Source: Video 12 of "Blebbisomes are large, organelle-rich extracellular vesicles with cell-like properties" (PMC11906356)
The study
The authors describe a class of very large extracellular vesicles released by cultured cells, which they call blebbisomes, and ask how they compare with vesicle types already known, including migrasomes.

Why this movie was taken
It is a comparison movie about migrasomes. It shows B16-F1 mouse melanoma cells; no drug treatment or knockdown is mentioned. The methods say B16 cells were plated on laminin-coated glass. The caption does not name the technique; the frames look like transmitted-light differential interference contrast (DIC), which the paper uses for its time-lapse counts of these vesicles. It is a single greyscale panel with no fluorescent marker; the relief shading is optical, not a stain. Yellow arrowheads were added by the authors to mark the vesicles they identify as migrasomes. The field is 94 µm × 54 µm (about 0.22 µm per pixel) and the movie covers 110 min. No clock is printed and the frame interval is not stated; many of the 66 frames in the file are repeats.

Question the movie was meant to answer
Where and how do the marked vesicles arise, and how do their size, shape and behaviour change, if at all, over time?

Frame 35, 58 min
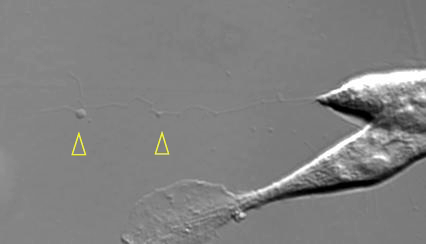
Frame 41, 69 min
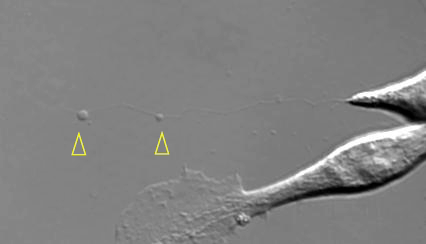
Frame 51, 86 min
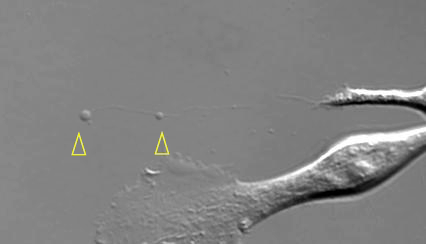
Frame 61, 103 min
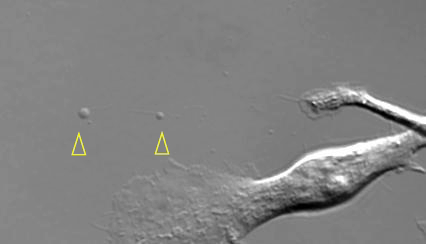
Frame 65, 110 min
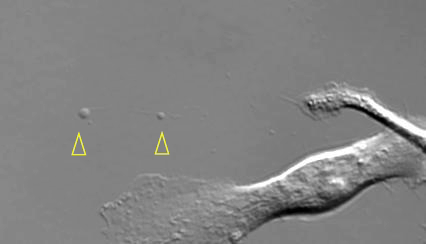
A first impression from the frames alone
The tether seems to fail at or beside an anchored node that never became a migrasome. From 58 to 77 min a small dot sits on the tether a few micrometres to roughly 15 µm ahead of the tip, at nearly one place. After the gap appears at 81 min, the free end of the parent's thread lies at about that same place and stays within about 1 µm of it to 110 min, while the tip advances toward it. A pinned node would concentrate stress and mark the break point. The dot seen farther out at 81 min could then be a different body, or the node's contents carried away by recoil, with the attachment left behind. Nodes may therefore have two fates, swelling or breakage, and this one never visibly swelled.

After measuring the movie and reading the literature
A cell's trailing thread parts near a dot
In one melanoma-cell movie the membrane thread trailing behind a cell parted within a few micrometres of a small stationary dot that never swelled, but this is one event, seen at 5.5-minute spacing, and whether the dot caused the break is untested.

As the upper melanoma cell pulls back it leaves one long membrane thread. Two swellings on it become the marked migrasomes. A third, unmarked dot lies nearer the cell. The reader proposed that this dot was glued to the glass, never swelled, and set the place where the thread broke. The tests that would settle this, imaging every few seconds and an adhesion label, are not available, and most tests that could be run went against the dot as cause.

The picture itself is real, for one dot on one fibre. The file holds 20 distinct images about 5.5 min apart, with almost no drift. From 58 to 77 min the dot stays within 0.4 µm and does not grow, while the same measure shows the inner migrasome growing by half. At 81 min the dot is gone and a gap has opened just outward of its site. The thread still joined to the cell ends 0.2 to 0.7 µm from the dot's position along the fibre and stays there to 110 min, while the cell advances about 9 µm toward it. The thread also shifted sideways by about 1 µm, and video compression leaves its end uncertain by up to 1.75 µm.

The cause is untested. By 69 to 77 min the cell had stopped retracting, so the break does not follow active pulling at this time resolution. The clear bend expected of a pinned taut thread is about 4 µm farther out, where a fragment survives to the end. The gap lies between the two places. Nodes and bends are so frequent that 29% of the thread is within 1 µm of one and 60% within 2 µm. Two other stretches of thread vanish later, neither beside a long-standing stationary dot, so the pattern fits 1 of 3 losses here and 0 of 1 in the other migrasome movie, where the fibre is faint.

A similar dot appears about 8 µm farther out as the first disappears. It may be the same bead carried by recoil, or a new one. The thread could therefore have broken elsewhere and the cell re-extended along its old path.

The source paper does not discuss break sites in the passages, figure and review file checked. Published work already says that migrasome sites tether fibres and that fibres later break, and that swellings can fail to mature and tubes can rupture. What is left as new is one break position. Attachment near the dot is plausible; 'nodes swell or break' remains a hypothesis.

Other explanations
1. The break was at the dot because the dot was anchored (reader's reading). For: position and fixed stub. Against: points a-e above; 1 event. About 0.15 as a causal claim.
2. The break was between dot and cell; the dot was carried outward with the distal thread and the cell re-extended along the old track before frame 48. For: a dot of the same response appears 38 px (8.3 µm) outward; thread traces remain on its cell side (frames 51, 55); the stub is about twice as contrasted as the old thread (7-10 against 3-6 at x = 286-296), about 1 µm higher, and the cell is protruding. Against: it must stop by chance at the dot's x. About 0.2; not excluded.
3. No break: thread out of focus or erased by compression. Against: gap persists over six images, the stub shifts, the distal thread reorganises. For: thread contrast is only about twice background, and compression probably sets the apparent end point. About 0.05 for the whole gap.
Separate question: is the outer dot at 81 min the old dot or a new bead? New bead: fibres bead after breaking (reviews PMC7617726, PMC11473597). Old dot: similar response, simultaneous disappearance. Undecided, about even.
Also considered: the dot is debris on the glass. Against: it lies on the thread and vanishes with the break, while debris at (271,131) stays to 110 min. About 0.1.

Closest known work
Nearest, PMC5674152 (opened): integrin puncta mark migrasome sites; migrasomes are stationary while fibres sway and are the points tethering fibres to the matrix; fibres eventually break. Same: anchored nodes, later breakage. Left as new: only the position of one break relative to a node that did not grow, which the text read does not address.
PMC9950420 (opened): swellings on pulled membrane tubes dissipate without TSPAN4; TSPAN4-containing tubes rupture more, perhaps at domain boundaries; swellings survive rupture. Differs: artificial tubes, domain boundaries rather than adhesive nodes.
PMC7617726 and PMC11473597 (passages): fibres pearl on breaking into 50-250 nm retractosomes; migrasome sites are the primary anchors of fibres. The primary retractosome paper was not found in the search and not read.
PMC10397319 (passages): Rab35 loss gives more and longer fibres with fewer migrasomes; break sites not discussed in the passages read.
PMC9023195 (passages): states only that fibres break.

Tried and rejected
Drift and repeated frames as the cause: rejected. Focus: unlikely, debris and migrasomes keep their contrast. Bend as a sign of pinning at the dot: not found there, found at x about 262. Dot as an early migrasome: no growth in 19 min. Other thread losses in the same movie as replicates: 2 further stretches lost, neither beside a long-standing stationary dot. Video 13: no match. Chance rate: nodes too dense for one event to inform. Ten literature searches found no map of break sites. Not possible here: fast imaging, adhesion label.

